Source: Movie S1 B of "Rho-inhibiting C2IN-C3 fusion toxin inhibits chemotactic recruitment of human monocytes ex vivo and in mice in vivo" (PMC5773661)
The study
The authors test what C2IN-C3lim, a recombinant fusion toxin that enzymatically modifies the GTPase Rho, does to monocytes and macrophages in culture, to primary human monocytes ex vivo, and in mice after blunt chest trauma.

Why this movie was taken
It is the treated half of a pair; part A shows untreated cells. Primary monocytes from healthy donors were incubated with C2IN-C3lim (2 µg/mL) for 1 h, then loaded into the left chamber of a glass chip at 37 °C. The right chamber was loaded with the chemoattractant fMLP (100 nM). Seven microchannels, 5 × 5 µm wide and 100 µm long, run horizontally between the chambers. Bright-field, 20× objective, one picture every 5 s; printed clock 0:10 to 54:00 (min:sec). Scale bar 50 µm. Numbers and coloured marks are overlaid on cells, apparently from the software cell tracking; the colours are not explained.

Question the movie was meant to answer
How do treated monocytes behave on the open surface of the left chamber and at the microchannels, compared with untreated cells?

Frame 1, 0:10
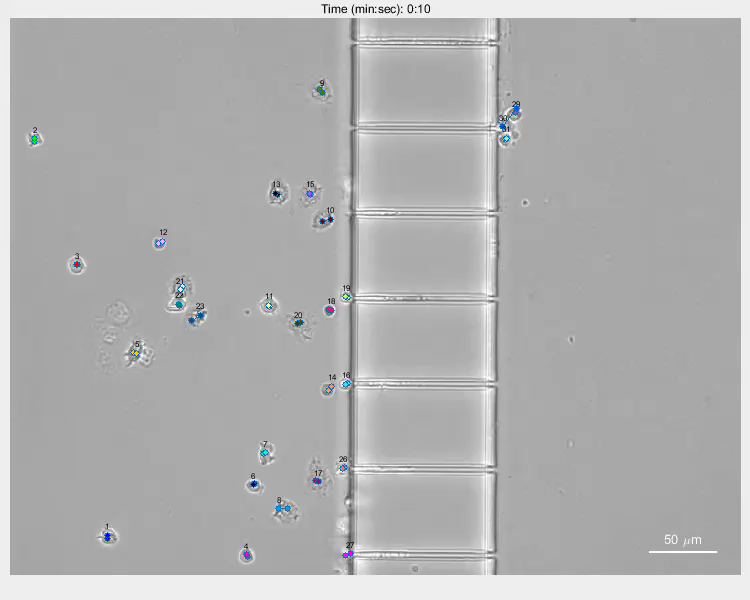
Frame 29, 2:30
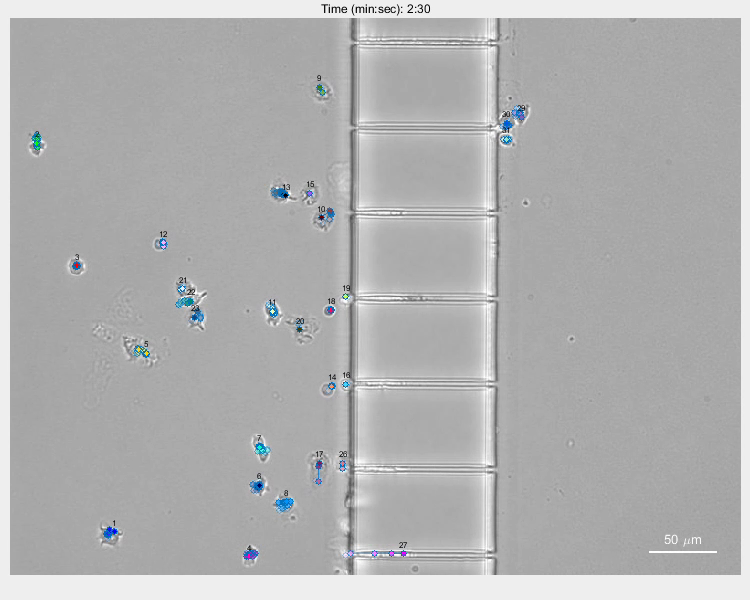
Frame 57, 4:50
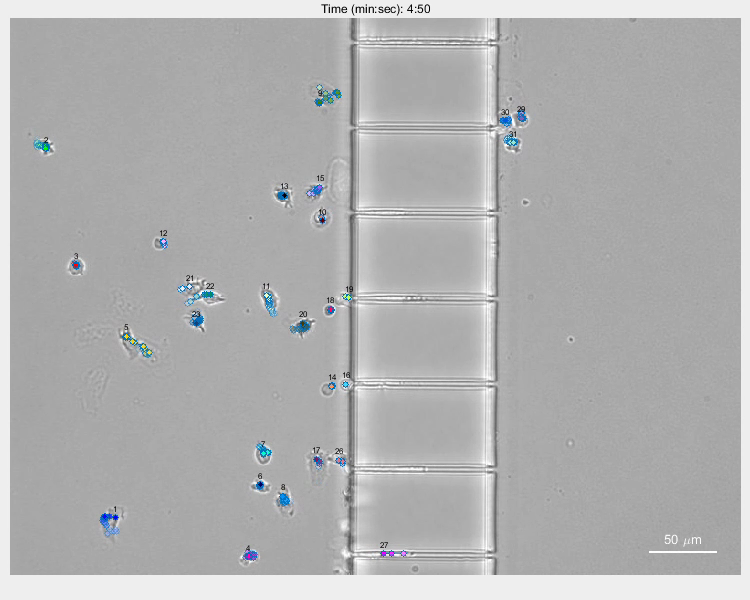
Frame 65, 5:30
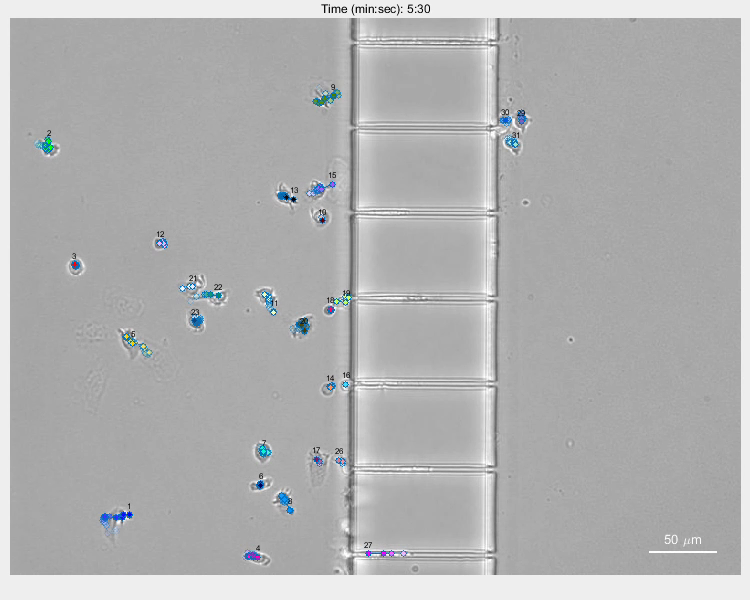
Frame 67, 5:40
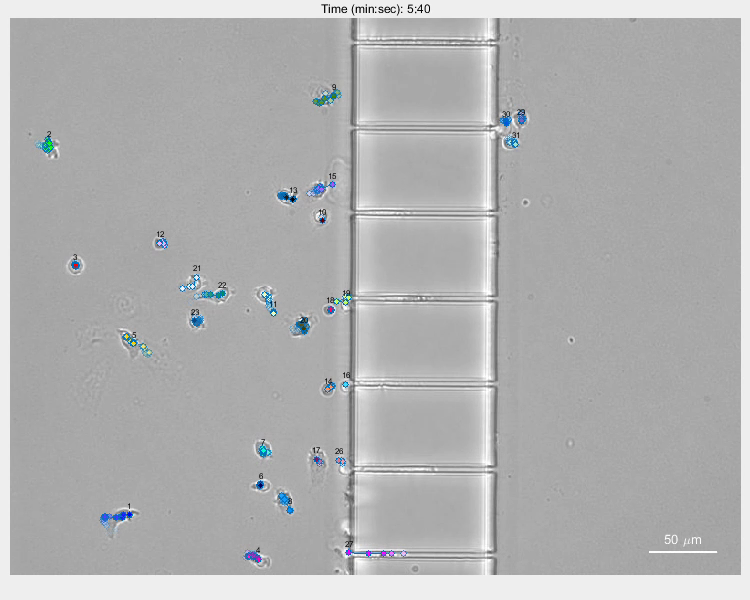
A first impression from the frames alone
Cytoplasm enters the channel while the rounded body stays outside, and the process is later withdrawn. Frames: a granular process about 30-45 µm deep occupies the channel at 27 while a rounded body stays at the mouth. It shortens stepwise and is gone by about 39:30. At 10, the body tapers and then sits on the opening from 29:40 with a tip inside. It leaves after 41:00, still joined by a thin strand. Both look like long exploratory entry without transfer of the cell body. Known: passing the nucleus through a narrow opening usually needs actomyosin force. Inference: protrusion survives Rho modification, but the step that fails is bringing the nucleus-containing body in. That would be more specific than 'cells do not migrate'. It is not shown that each strand belongs to the body at its mouth; a second squeezed cell is possible.

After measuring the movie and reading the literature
Grainy channel strands may be separate squeezed cells
Of the two strands said to be probes sent into narrow channels by round cells at the openings, one was there before its supposed owner arrived and the other stayed when the round body slid away, so both are better read as squeezed cells in their own right, although no nuclear dye tests this.

The test that would settle this, a nuclear and membrane label, does not exist for these films, so what the strands are is inferred from timing and shape. A second test, whether drift in the chip explains the withdrawal, was run and came out against that idea.

The first reader saw granular strands in two channels with a rounded cell at each mouth, and proposed that Rho-modified monocytes push cytoplasm in but cannot bring the nucleus through. The strands are real, and that in channel 7 shortens from about 46 to 18 um before vanishing at 39:30. The link to the bodies fails in 2 of 2 channels. In channel 3 the material is inside at the first frame, while cell 10 is still apart on the open surface, and it remains after cell 10 leaves. In channel 7 the round body slides away down the wall while the strand stays. Earlier, at 6-9 min, that body touches the mouth and one cell cannot be excluded. During the withdrawal a bulge at the mouth may be the strand's own rear, so a cell partly entered and backing out remains possible.

One untreated cell, followed from a round body at the mouth to full entry, becomes a similar strand 37-40 um long. In the treated movie 2 of 7 channels hold detached bodies that move toward the attractant, one at about 5 um/min, while other cells stay outside. Against this reading, channel 6 shows flickering texture up to 15 um deep beside a body that stays outside, so short tips may exist.

Features in channels 1, 2 and 5 drift left and reverse near 39.6 min, suggesting a small pressure difference that nobody measured. Channel 7 does not follow it: correlations over 10-38.5 min are 0.13, -0.21 and -0.55, and the higher values first found included minutes when the channel was empty. The cause of the withdrawal is therefore unknown.

The paper plots slower movement and writes that treated monocytes do not migrate at all; strands and withdrawal are absent. Nearest is PMC4848558, where Rho inhibition strongly slows human monocytes in dense collagen. What is left as new is small: two treated-movie cells advanced in channels and then stayed at the exit for over 30 min, whereas three followed control cells left. Failure of nuclear entry is not shown.

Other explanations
1. First reader's reading, a long process from the mouth body with the nucleus left outside, then withdrawn. For: channel 7 depth and shortening; contact at 6-9 min; short tips at body 26. Against: timing in channel 3, departure of body 28, detached bodies in channels 4 and 6. Channel 3 about 0.04; channel 7 about 0.2.
2. One cell partly in channel 7 at 29-39 min, its rear the bulge outside, backing out. Not excluded; about 0.5. This would be a failed entry by a cell, but where its nucleus lay is unseen.
3. Passive expulsion by a pressure difference. For: same-sign drift in channels 1, 2, 5 with reversal near 39.6 min. Against: no correlation over 10-38.5 min, strand held position during 20 min of drift, channels 3 and 4 did not drift, strand was out by 39:40, before or at reversal. About 0.15 as main cause.
4. Static debris or wall relief: true of dark marks in channel 4 (x 405-428) and the residue in channel 7, false for moving strands.
5. Tracking or display artefact: markers hop and contrast steps at about 5:35, 12:15 and 31 min, but strand edges run smoothly across them.

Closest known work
Nearest, opened: PMC4848558: human monocytes in fMLP gradients with TAT-C3, Y-27632 or blebbistatin; motility modestly reduced in loose and profoundly in dense collagen. Same cells, attractant and Rho dependence; differs in collagen rather than channels, and reports no withdrawn process in the passages read.
PMC6474329 (opened): dendritic cells in 8, 5, 3 um channels; blebbistatin cuts speed 30% at 5 um and blocks passage mainly below 3 um. Differs in cell type and drug.
PMC11495937 (opened): HT-1080 cells; blebbistatin or Y-27632 suppress entry into tight channels; pressure steers confined cells. Differs in cell type and imposed flow.
PMC4485225 (opened): review of C3 toxins in monocytes/macrophages; cites Worthylake 2001 on RhoA in monocyte tail retraction, seen as a reference only.
PMC7551598, PMC4796365: search results only.
Left as new: at most the two cells of channels 4 and 6, a small case of reduced but persisting confined movement.

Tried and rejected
Drift as the cause of channel 7's withdrawal: tested before the reversal and not supported; the earlier correlation over 30-50 min is withdrawn. Even channels 1 and 5, r = 0.98 over 30-50 min, correlate only -0.12 over 10-38.5 min; the shared drift rests on same sign and near-simultaneous reversal.
Automatic edges: contaminated by walls and overlay.
Speeds of fast control cells by cross-correlation: saturated.
Vertical drift estimate: unreliable.
Markers 10 and 27 as cell identity: they hop.
Mouth waiting as treatment-specific: one untreated cell sits at the channel 1 mouth from about 13 min to the end, and others touch mouths late without entering; numbers are too small for a rate.

